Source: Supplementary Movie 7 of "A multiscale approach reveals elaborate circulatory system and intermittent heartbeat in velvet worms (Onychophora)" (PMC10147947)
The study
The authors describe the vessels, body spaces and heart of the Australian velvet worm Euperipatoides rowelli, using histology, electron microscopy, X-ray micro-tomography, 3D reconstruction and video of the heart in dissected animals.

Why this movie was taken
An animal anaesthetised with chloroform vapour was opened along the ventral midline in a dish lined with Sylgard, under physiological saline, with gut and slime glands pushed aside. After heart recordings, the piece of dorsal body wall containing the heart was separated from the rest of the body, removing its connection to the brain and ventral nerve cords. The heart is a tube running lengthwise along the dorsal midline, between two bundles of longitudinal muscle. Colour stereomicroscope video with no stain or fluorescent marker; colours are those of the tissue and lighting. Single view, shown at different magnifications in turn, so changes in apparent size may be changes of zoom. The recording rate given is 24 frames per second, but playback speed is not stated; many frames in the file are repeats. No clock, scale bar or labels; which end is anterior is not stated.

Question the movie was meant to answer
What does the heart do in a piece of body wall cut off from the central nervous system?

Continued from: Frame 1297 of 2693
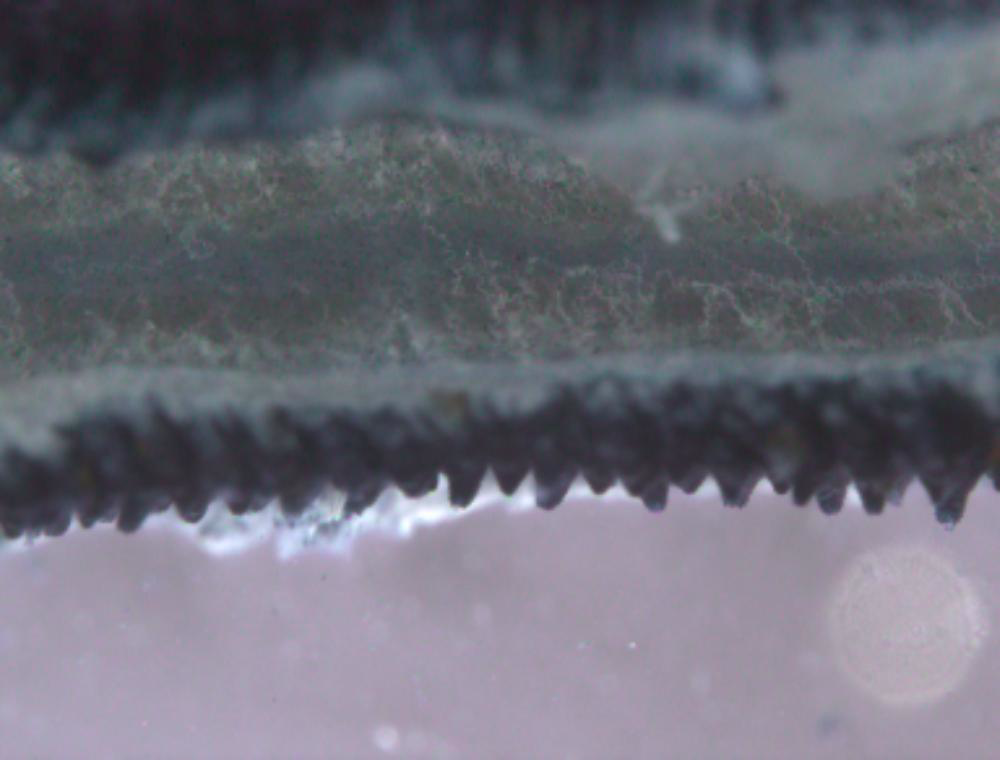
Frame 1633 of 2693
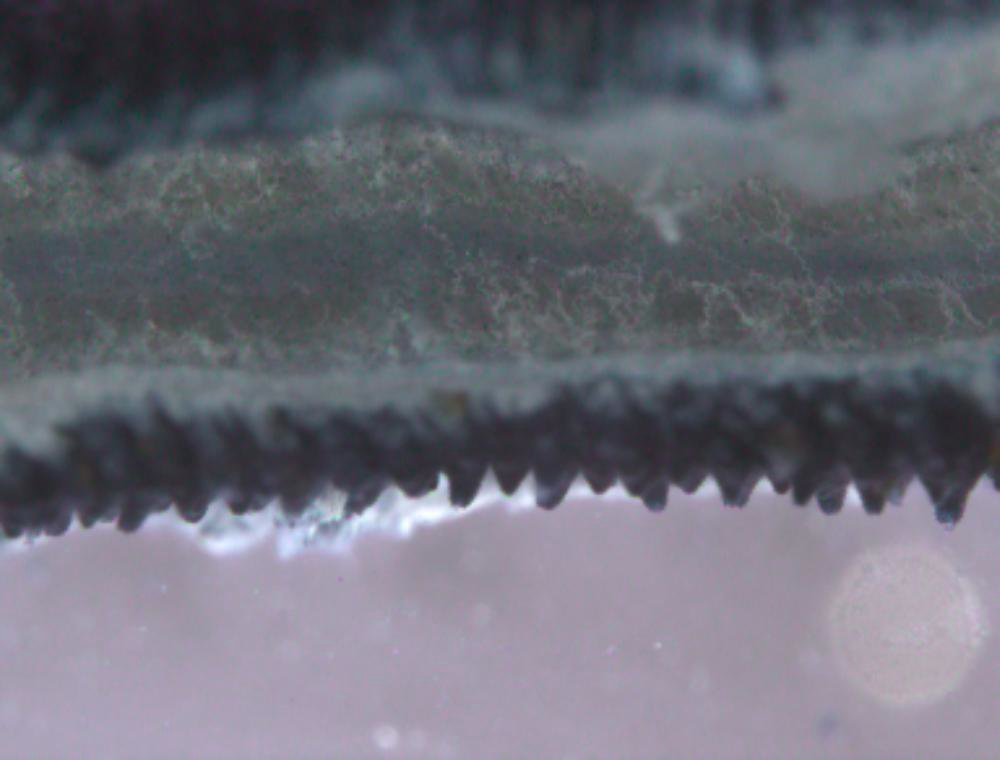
The heart contracts twice in this interval of about fourteen seconds, if playback is near real time. The first beat begins about two seconds in and the second about six and a half seconds after that. Each takes about a second to reach full excursion and one to two seconds to relax, and each moves the tissue in nearly the same way: the bundles converge on the midline by a few per cent of their spacing, and the tissue nearest the heart slides along the body by roughly a tenth of the distance between skin papillae, while the skin stays almost still.

This close repetition is the mark of a pacemaker that discharges as an all-or-none event. Beat strength is steady, but timing is not, since this gap is about half as long as some earlier ones. The force-producing machinery therefore seems intact in the isolated heart, while the timing of its trigger is loose. Loss of regulating nerve input is one possible reason, with cutting, saline and residual chloroform as others.

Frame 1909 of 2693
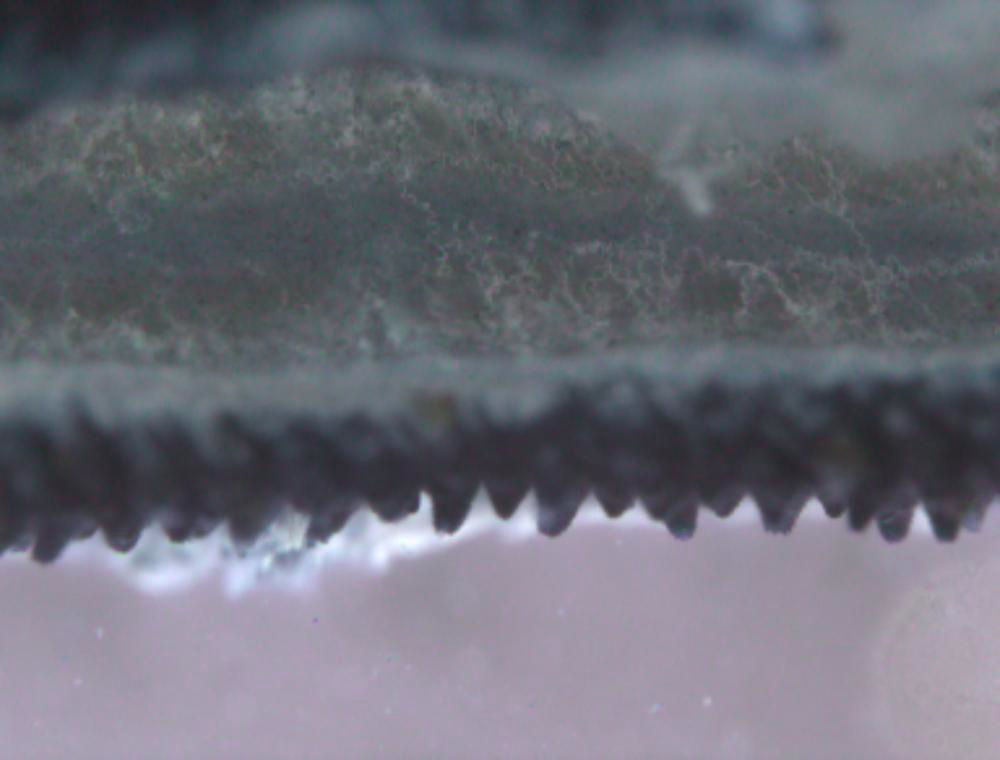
The heart beats once more, beginning about four seconds into this interval and about nine and a half seconds after the previous beat, if playback is near real time. The bundles converge, slide along the body and return within about two and a half seconds, with much the same size and time course as before. The later change is zoom: after the beat, heart, threads, tissue tag and skin papillae all spread together by about a fifth, with no contraction hidden in it.

The whole visible length of heart takes part. Its different stretches start moving within about a tenth of a second of one another, so no slow wave can be seen travelling along it. Either excitation spreads fast through this piece, or a nerve or several pacemakers set off the whole length almost together. The pull is somewhat larger toward one end of the view. Tight coordination after the cut shows that whatever couples the stretches of heart to one another also lies within the strip.

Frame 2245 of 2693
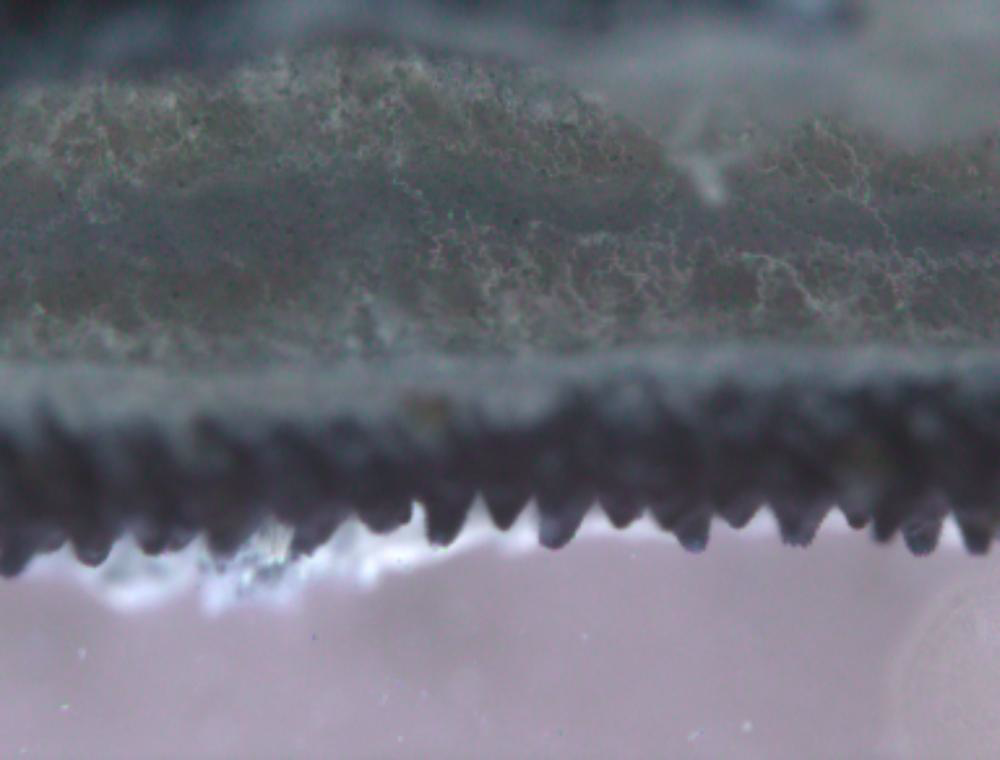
The heart pauses for most of this interval and then beats again. Early on, heart, probable tracheae, tissue tag and skin papillae spread apart together by less than a tenth as the zoom finishes. The tissue then stays at rest until both bundles draw toward the midline and slide along the body, returning to rest within about two and a half seconds, if playback is near real time. About seventeen seconds separate the start of this beat from the last, the longest gap so far, yet the contraction is of ordinary strength. The skin margin is also drawn very slightly inward, so the pull reaches the edge of the strip.

A long gap followed by a normal beat points to a hesitant pacemaker rather than failing muscle. This species has a nerve running along the heart, with side fibres in the heart wall; those of its fibres that carry the neuropeptide PDF have their cell bodies only in the central nervous system (PMC7235175). They have been cut off from those cell bodies here, so the basic rhythm does not need that input, although its regularity might.

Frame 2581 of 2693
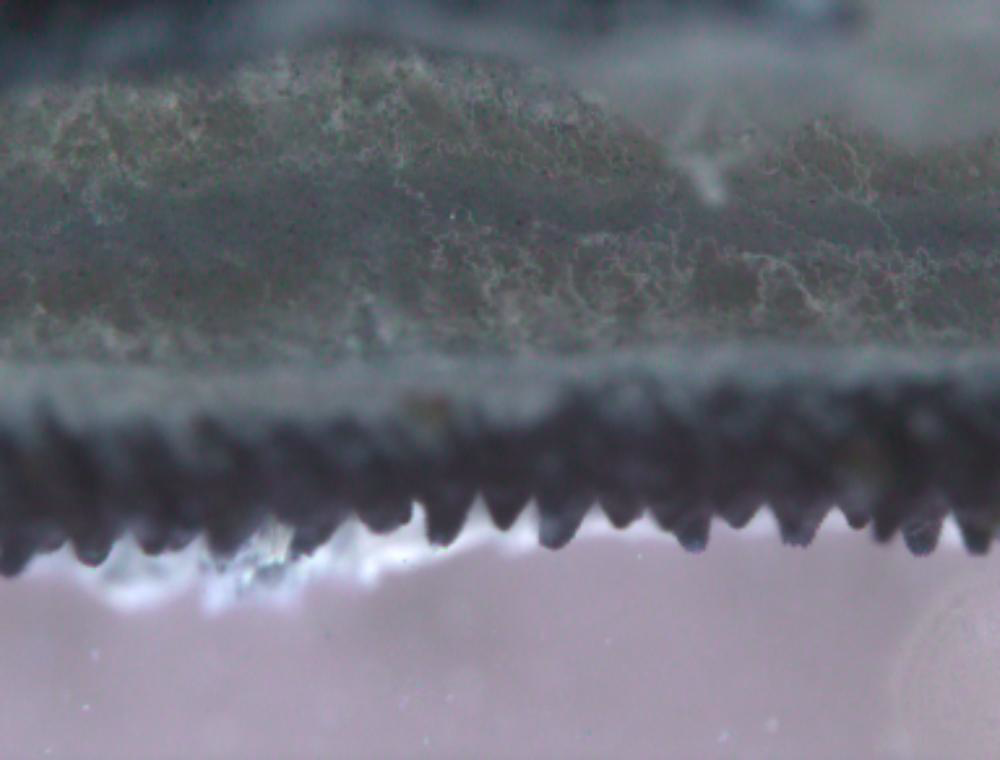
The heart contracts twice in about fourteen seconds, if playback is near real time, with magnification constant throughout. One beat begins within a second of the start, only about five and a half seconds after the previous one, and the next about eleven seconds later. In both, the bundles converge and the tissue nearest the heart slides along the body while the skin hardly moves. At the end of the interval the heart is still relaxing from the second beat. Specks in the saline drift during the rests as well, so their movement reflects currents in the dish rather than pumping.

The thread crossing the heart obliquely is displaced with each beat, and its end at one bundle moves farther than its end at the other, so it must slacken slightly as the heart tightens. Beat gaps now range from about five to seventeen seconds without a steady trend. Rhythm persisting this long makes a brief after-effect of cutting an unlikely explanation.

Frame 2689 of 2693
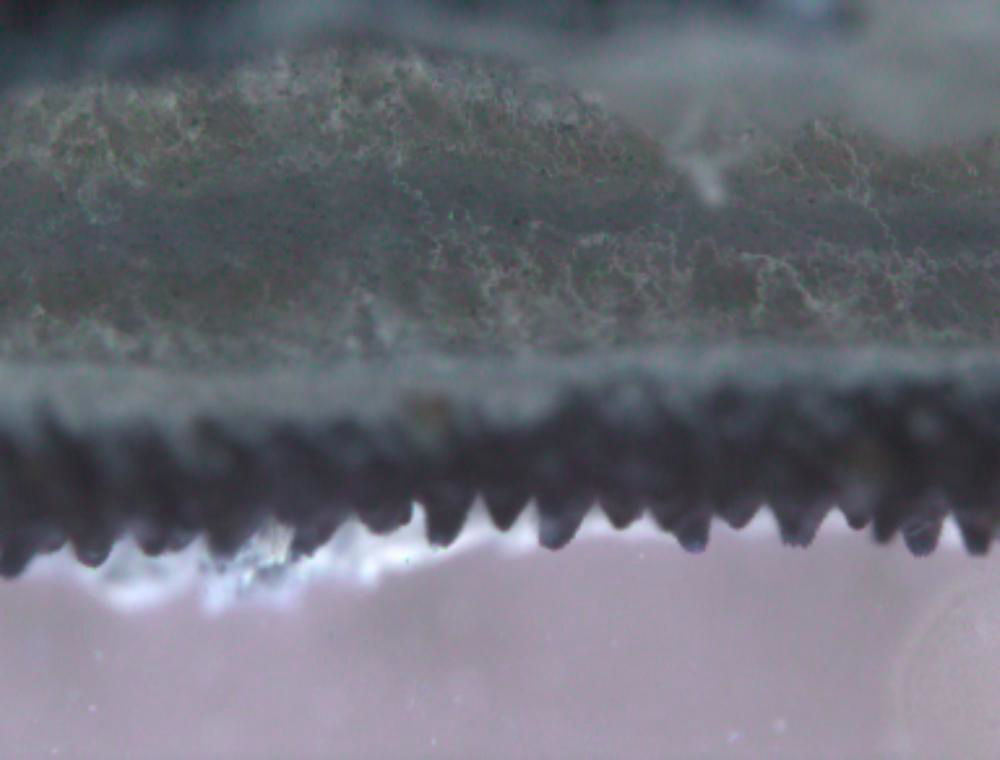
The heart finishes relaxing from its last contraction within about a second of the start of this interval, if playback is near real time, and then rests to the end of the movie. The bundles ease apart and slide back, carrying the oblique thread and the threads over the muscle, probably tracheae, to their former positions. After that the tissue stays still for about three and a half seconds while specks in the saline drift slightly. Given the five to seventeen seconds between earlier beats, this is an ordinary pause and not arrest.

The piece of heart was therefore still beating close to the end of the movie, cut off from the brain and ventral nerve cords. The drive for the beat must lie in the strip, in the heart muscle, in nerve cells on or beside it, or in both. The movie does not separate these; blocking nerve impulses in such a piece, or recording from the heart muscle, would.

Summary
The velvet worm heart is a muscular tube along the dorsal midline. In onychophorans generally, it draws haemolymph in through valved ostia and drives it along the body by rhythmic contraction. Here a strip of dorsal body wall was cut free, removing the brain and ventral nerve cords. Times assume near real-time playback.

The heart keeps beating slowly. Eleven contractions begin at about 1, 10, 25, 35, 47, 57, 62, 72, 89, 94 and 105 s of the 112 s movie, separated by about 5 to 17 s, on average about 10 s. In each, the two muscle bundles flanking the midline draw together by a few per cent of their spacing and slide along the body, reaching full excursion in about a second and relaxing over one to two more. The skin hardly moves and the tissue is still between beats. The visible length of heart acts almost at once. Zooming and focusing alternate with steady views, the longest from about 40 to 77 s.

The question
The isolated heart goes on contracting, so its rhythm does not need the brain or ventral nerve cords. The best evidence is at steady magnification: the beats starting near frames 1136, 1341, 1496, 1726, 2131, 2261 and 2531. They repeat the same movement, strongest beside the midline. The beats near frames 31, 231, 606 and 831 are smaller on view or overlap zoom or refocusing.

The movie answers the question in part. It does not show whether the pacemaker is heart muscle or local nerve cells, and because the heart wall is poorly resolved, the beat is read mainly from its pull on neighbouring tissue. In the authors' recording of a heart in a living animal (Supplementary Movie 2), beats come every 1.2 to 1.8 s and the heart narrows from about 235 to 140 µm. The isolated heart is roughly seven times slower if playback is real time. Lost nervous input, temperature, chloroform, injury or lack of filling could each slow it.

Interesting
1. Beat strength is nearly constant while the gaps vary about threefold. The trigger may be loose without central regulation, with each firing still recruiting the whole tube. In this species, PDF-containing fibres reach the heart nerve from cell bodies found only in the central nervous system (PMC7235175), so they are candidates for such regulation. I am confident of the uneven timing, unsure of its cause. Applying the peptide to isolated hearts could test it.

2. Each beat slides the tissue near the heart toward the same end of the strip as well as inward. The heart may shorten lengthwise as it narrows, or be anchored more firmly at one end; a twitch of the longitudinal muscle could contribute. Confidence is moderate for the movement, low for the reason. Tracking marks on the heart wall of a strip free of longitudinal muscle would help.

3. Many fine, branching threads, probably tracheae, lie over the muscle bundles and few over the heart (frames 955–2689). One crosses the heart obliquely and shifts with each beat, one end more than the other, so its kinks may provide slack against repeated bending. I am fairly sure of the movement, less of the threads' identity. Electron microscopy could show what they are and whether they attach to the heart wall.

